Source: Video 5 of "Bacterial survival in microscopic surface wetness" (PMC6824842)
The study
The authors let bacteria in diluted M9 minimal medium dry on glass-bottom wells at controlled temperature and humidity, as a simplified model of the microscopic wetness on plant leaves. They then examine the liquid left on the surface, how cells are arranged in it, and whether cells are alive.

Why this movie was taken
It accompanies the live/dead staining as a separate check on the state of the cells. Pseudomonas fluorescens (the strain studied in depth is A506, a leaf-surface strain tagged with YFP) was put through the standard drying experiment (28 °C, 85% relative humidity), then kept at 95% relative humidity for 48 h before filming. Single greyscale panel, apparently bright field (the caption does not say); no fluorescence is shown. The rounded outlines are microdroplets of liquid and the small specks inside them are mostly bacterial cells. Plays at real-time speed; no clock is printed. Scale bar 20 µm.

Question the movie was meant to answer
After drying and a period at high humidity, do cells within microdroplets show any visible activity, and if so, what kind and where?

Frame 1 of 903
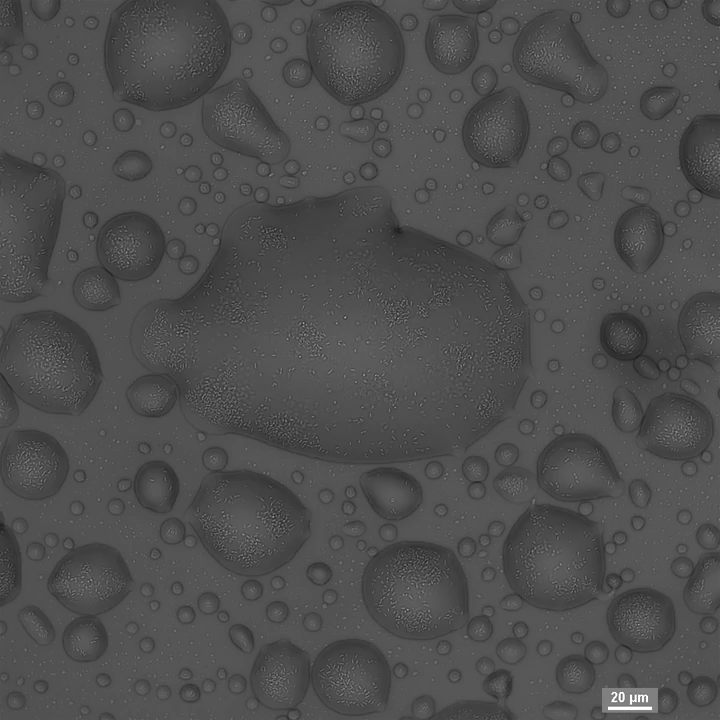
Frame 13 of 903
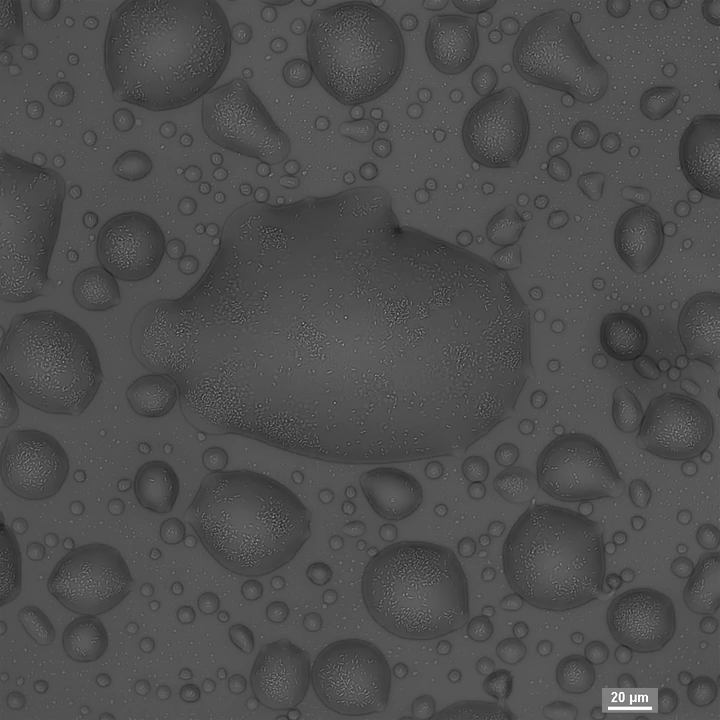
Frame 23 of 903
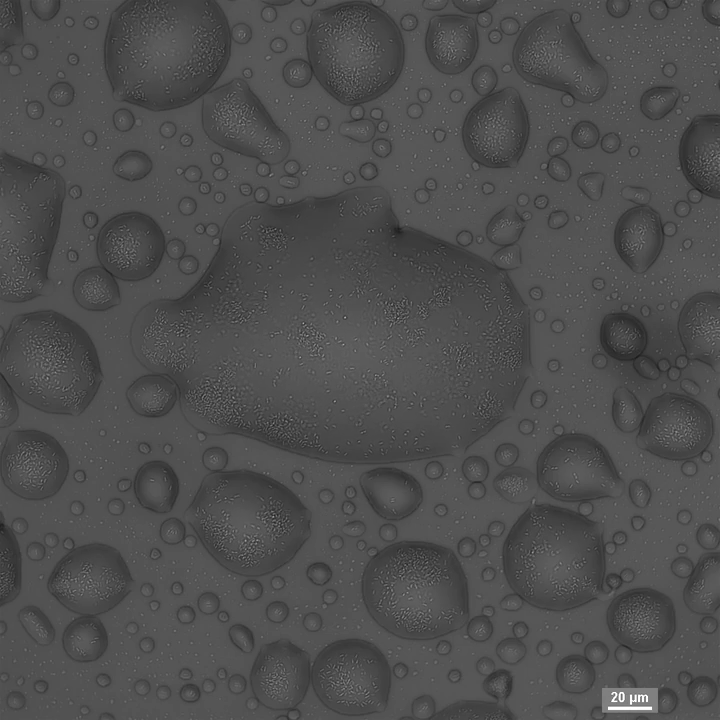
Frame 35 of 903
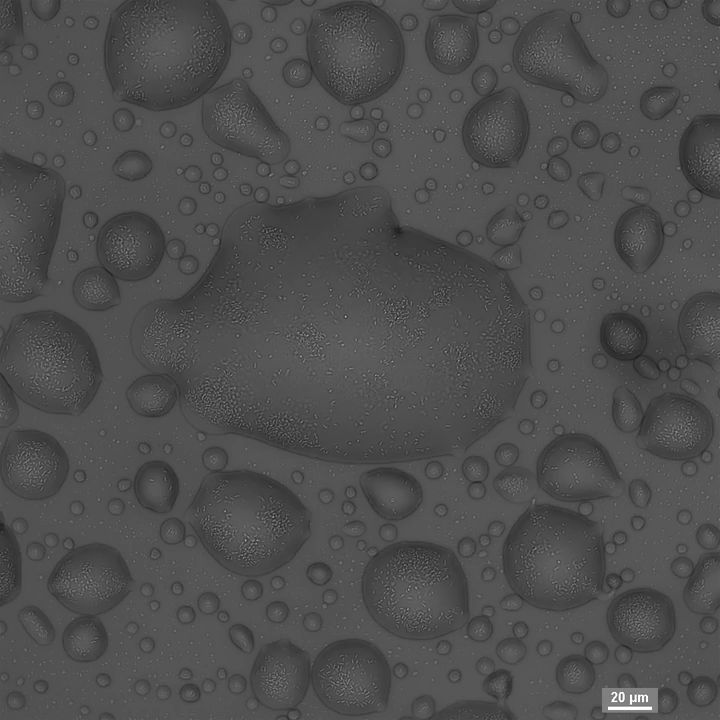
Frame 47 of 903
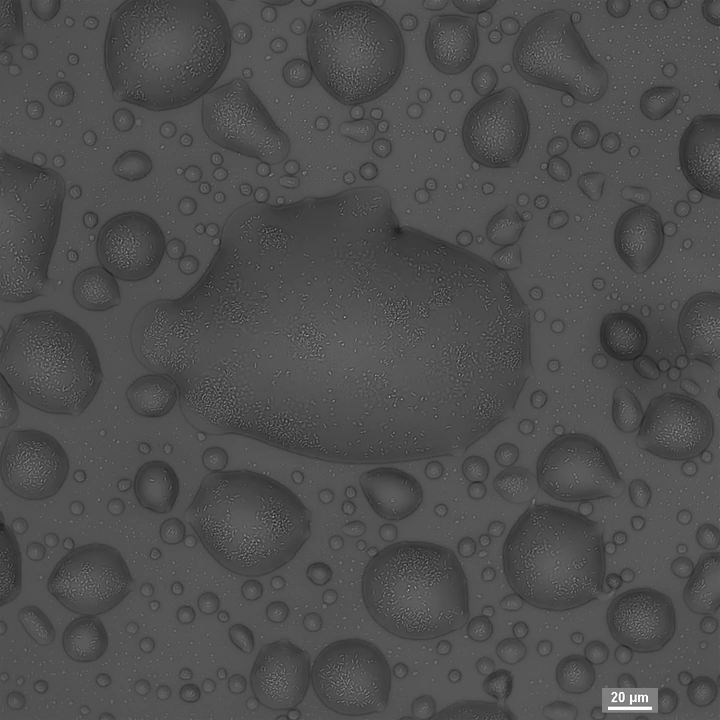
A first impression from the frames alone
Cells swim in liquid whose nominal water activity is near the growth limit of the species. The frames show directed runs among fixed neighbours from start to end. Liquid equilibrated at 95% humidity should have a water activity near 0.95. For NaCl that corresponds to more than 1 molal, and it lies around the low end of growth limits usually quoted for P. fluorescens. If the droplets were at that equilibrium during filming, these cells power flagella where they may hardly be able to divide, so motility and growth would fail at different dryness. The actual droplet salinity is not measured here.

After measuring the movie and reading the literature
Swimming bacteria in salty droplets, salinity never measured
A minority of bacteria swim in the larger droplets two days after drying (51 of 1,211 tracked paths hold a straight run, against 3 to 7 expected by chance), as the paper already says, but the film measures neither salinity nor division, so it cannot show that swimming continues where growth stops.

What cannot be tested comes first. The claim that cells swim at a dryness where growth fails needs salinity, division and swimming measured in the same droplets. This film offers only swimming. No tool calls remain, and no movie of the paper carries a salinity readout.

What the film shows. Two days after drying, some P. fluorescens cells swim in the larger droplets while most rods stay put. The image does not shift. Of 1,211 tracks, 51 hold a sustained straight run, against 3 to 7 when frame order is shuffled and none of 20,000 simulated Brownian walkers. These are path fragments, not cells. A looser set of 83 runs points in no common direction, and 60 lie in the largest droplet. The sparse droplet has only three strict runs, without a null of its own, though long curved paths are plain in the projection. Speed cannot be given: the median sits on my selection floor. A more sensitive tracker failed its null and was dropped. In Video 4 long paths are visible by eye, but the count there also failed its null. Flagellar drive is inferred from the runs; no non-motile control exists.

What the paper says. It names both the swimming and, in other samples, division every 23 h in large droplets at above 95% humidity. A506 doubles in 85 min at 5x M9, about 25 h at 10x, and not measurably at 20x. Arithmetic puts 95% humidity near 10x M9 if ideal, or 7x when scaled from the measured 23x at 85%. Both lie within or above the slow-growth range on the dilute side. Against this, the 10x culture barely grew, non-ideality could push the droplets past 10x, and the division sample was dried differently. The other way, droplets swelled within 35 min at about 95% and the plate was sealed with pure water, so real salinity may have been lower.

Verdict. Swimming is real and already reported. A gap between motility and growth limits is not supported, though not excluded. The nearest independent work has E. coli losing motility at 0.6-0.75 M NaCl within a day, so swimming at 2-2.9 Osm would be notable if salinity were measured; I give that reading 12%. Other known limits on Pseudomonas swimming at surfaces concern film thickness. Figure 2-S4, on NaCl-only droplets, was not opened. The decisive test is a calibrated dye with swimming and division scored together, beside concentrated bulk M9.

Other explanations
(1) First reader's reading, flagella work at a dryness where growth has failed: ~10%. For: nominal 95% RH lies near the A506 bulk limit between 10x and 20x M9 and the 10x curve is feeble. Against: division reported at >95% RH in another sample. The needed test (salinity plus division in these droplets) cannot be run on this film.
(2) Droplets far more dilute than 95% equilibrium, since the plate was sealed with pure water between wells at >95% RH: ~50%, compatible with the best explanation; not distinguishable here. Non-runner MSD gives D ~0.16 um2/s if 30 fps (inference), too insensitive to separate 3x from 10x M9.
(3) Brownian motion or linking errors: rejected for the population (51 vs 3-7 and 0/20,000), not for each track, and not separately for the sparse droplet.
(4) Flow or drift: disfavoured by zero shift, still neighbours and R=0.13; local eddies not separately tested.
(5) Frame duplication or keyframe steps: present but do not by themselves draw smooth paths.

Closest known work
Nearest: PMC6824842 (source, opened), same film; swimming and slow division both already reported at high RH. Left as new: only our run count, and an untested question about salinity at filming.
PMC11676641 (opened): E. coli in NaCl; 0.4 M is the highest NaCl with motility at 24 h, none at 0.6-0.75 M. Same: motility under osmotic stress. Differs: other species, bulk, sudden exposure, survival rather than division.
PMC4725831 (opened): Pseudomonas protegens swimming practically ceases near -2 kPa because films thin and disconnect; geometric rather than solute limit.
PMC4302598 (opened): Caulobacter loses motility in hyperosmotic glycerol.
PMC8076497 (opened): authors' review, motility in microscopic wetness is hypothesised to be affected and left for research.
PMC9723546 (opened): droplets at ~98% RH, very slow growth.
PMC6824863 (opened): no relevant passage returned.
PMC10707856 (abstract only): salt stress and mobility in P. putida and P. simiae, an unread lead.
Ten searches found no paper comparing motility and growth limits of P. fluorescens by water activity.

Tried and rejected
Low-threshold tracking: null above real, discarded. Video 4 run count: null above real; only the visible paths are used, and the still sheet does not settle it alone. Swimming speed: set by the selection floor, withdrawn. Runner MSD as evidence: circular, withdrawn. Salinity from Brownian motion: too insensitive, frame rate unverified. Droplet-size trend: seen but small droplets hold fewer cells, moving pixels are not swimming, and the paper already reports survival mainly in large droplets.

